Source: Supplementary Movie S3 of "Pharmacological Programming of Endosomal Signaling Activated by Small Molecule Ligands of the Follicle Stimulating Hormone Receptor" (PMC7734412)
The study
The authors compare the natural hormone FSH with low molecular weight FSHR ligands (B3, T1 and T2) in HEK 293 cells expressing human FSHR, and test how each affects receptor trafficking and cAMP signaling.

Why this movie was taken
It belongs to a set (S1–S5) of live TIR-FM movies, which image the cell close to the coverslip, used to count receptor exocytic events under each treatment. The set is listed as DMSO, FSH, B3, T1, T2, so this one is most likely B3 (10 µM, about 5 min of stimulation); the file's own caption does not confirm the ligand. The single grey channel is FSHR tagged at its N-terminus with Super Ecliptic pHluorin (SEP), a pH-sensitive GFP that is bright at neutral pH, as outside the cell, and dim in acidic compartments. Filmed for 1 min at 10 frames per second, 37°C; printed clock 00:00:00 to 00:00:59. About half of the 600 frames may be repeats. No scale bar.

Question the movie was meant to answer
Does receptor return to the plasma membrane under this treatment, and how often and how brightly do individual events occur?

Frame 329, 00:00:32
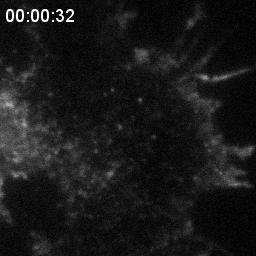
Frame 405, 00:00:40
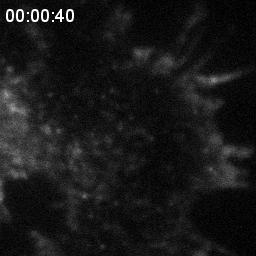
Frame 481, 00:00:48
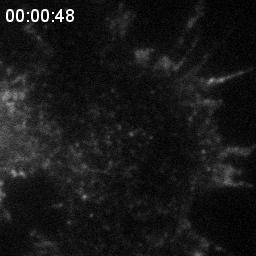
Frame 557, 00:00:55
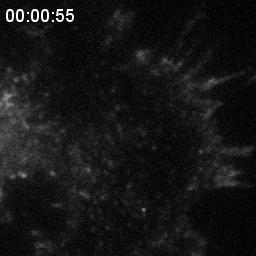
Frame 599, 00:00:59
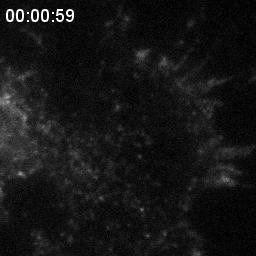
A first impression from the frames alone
A visible spot sits for about fifteen seconds, then a fusion flash occurs on it and a faint spot remains. Seen: a compact FSHR spot distinct by 36 s stays in place at 37, 39-41 and 46-48 s, is not disturbed by a large neighbouring release near 37 s, and coincides with a bright flash near 51 s. A fainter spot remains after the flash spreads. Most other fusions arise where no spot was visible. Inference: this could be a long-docked, weakly acidified vesicle that releases only part of its receptor, or fusion targeted beside a coated pit or receptor cluster. The first would imply two classes of carrier, acidic ones invisible before fusion and near-neutral ones visible before fusion, relevant to whether FSHR returns from very early endosomes before they acidify.

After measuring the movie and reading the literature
Faint spots precede some receptor fusion flashes
The reported receptor spot is real but outlives the flash beside it, so it is probably a separate structure; elsewhere in this one cell, 16 of 48 clear flashes began on a faint earlier spot and in 11 of them the spot was gone afterwards.

The tests that would settle this, a clathrin or APPL1 marker and pulses of acid medium, are not in these movies, and a sixth movie that might have been a second B3 cell could not be opened. What follows is one cell.

The reader saw a receptor spot sit for about fifteen seconds and then flash, and suggested a docked, weakly acidic vesicle that let out only part of its load.

The spot is real. It brightens in place over about two seconds from frame 361, with no visible arrival. It then dims, partly through a focus loss near frames 400-420, recovers, and fades by more than half before the flash. The flash at frame 513 is real and spreads as fusion should. Its centre lies 1.4-2.1 pixels from the spot, and the spot keeps most of its brightness for about four more seconds. The simplest account is a patch of receptor, perhaps a coated pit, with a separate carrier fusing nearby; such nearness happens by chance a few per cent of the time, and this case was picked from dozens. The offset does not prove it, since some flashes whose spot partly faded were offset as much. Partial release remains possible.

The wider idea fares better than its example. Of 48 strict, spreading, interior flashes, 32 had no visible earlier spot, 16 did, and in 11 the spot was gone afterwards. The same sites at other times gave 1 such disappearance in 274 readings. In the clearest cases, frames 224, 483 and 273, a spot appears or ramps up, sits for seconds, flashes and is gone. These look like docked carriers emptying, which is inferred, not seen.

The limits are plain. FSH did not repeat it (1 of 16), T1 did only weakly (6 of 123 against 7 of 565), and the other movies have too few flashes. Looser detectors gave weak or no excess because bright cell edges flicker, so the strict result is exploratory. Nor are two classes of carrier shown: the earlier signal totals about 8% of flash peak, which ordinary leftover SEP fluorescence might give.

The paper counts events and their brightness and does not discuss earlier spots. Its B3 kymograph contains a faint line before the burst, while its plotted trace subtracts pre-burst signal. Earlier work describes receptor lingering after fusion and treats SEP carriers as dark before it. What is left as new is a modest count in one cell.

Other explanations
1. At the index site, one long-docked vesicle releasing part of its receptor (about 20%). For: near coincidence, spot persists. Against: brightness little changed across the flash; it had already more than halved before it; offset, though this alone does not exclude it.
2. Fusion actively targeted beside a pit or cluster (about 10%). For: a second surviving spot, frame 538 (14.6 before, 12.6 after). Against: spots that survive a flash are only 1 of 48 against 7 of 274 control readings, no excess.
3. Noise, drift or duplicate frames for spot and flash (under 3%); focus explains part of the dip.
4. For vanishing spots, ordinary residual SEP signal in acidic, heavily loaded vesicles instead of a near-neutral class: at least as likely. Prior signal sums to 0.08 of flash peak over all 48 flashes, median 0.11 among visible ones; only frames 224 and 483 reach 0.22-0.27. Peaks are underestimated by spreading and some saturation.
5. Unrelated spots that happen to vanish: 1 of 274 control readings makes this unlikely for most of the 11.

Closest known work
Nearest, opened: PMC4217495, SEP receptors in neurons: spots persist more than 4 s AFTER fusion, sometimes with a second opening; not seen in heterologous cells; carriers described as invisible in SEP before fusion. Same: a stationary receptor spot tied to fusion. Different: here the spot precedes the flash, in HEK 293. 
Opened: PMC7930027, SEP is nearly dark in intact acidic vesicles and unsuitable for docking; our 11 of 48 flashes are an apparent exception, though 'nearly dark' allows a small residual. 
Opened: PMC5732320, same group, LHR puffs averaging 1.46 s; no prior spot mentioned in passages read. 
Opened: PMC7734412, the source. 
Titles/abstracts only: PMC6279376, PMC5511353, GPCR uptake at coated pits and clathrin plaques. 
Left as new: only the count of FSHR flashes that start on, and erase, a seconds-old faint spot, in one cell.

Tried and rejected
Measurements against the reading: FSH did not replicate under the strict test (1 of 16, p 0.34); the looser count of 5 vanishing of 19 in FSH is withdrawn, as several lie near bright edges. With the first looser detector in the main movie, near-spot flashes were 16 of 70 against 26 of 193 time-shifted, a weak excess, and 8 of 24 vs 28 of 67 in DMSO, no excess. A relaxed detector gave 60 of 200 visible before but also 45 of 200 after in the main movie, and equal before/after counts in DMSO (107/107 of 264), because of flicker at bright edges. T2 showed no excess. Flash offset proved a poor discriminator. The strict set was chosen after seeing these, so its permutation result is exploratory. Detection of 509 candidates was rejected as too permissive. No B3/T1 ligand comparison is claimed: one cell each, different display scaling.

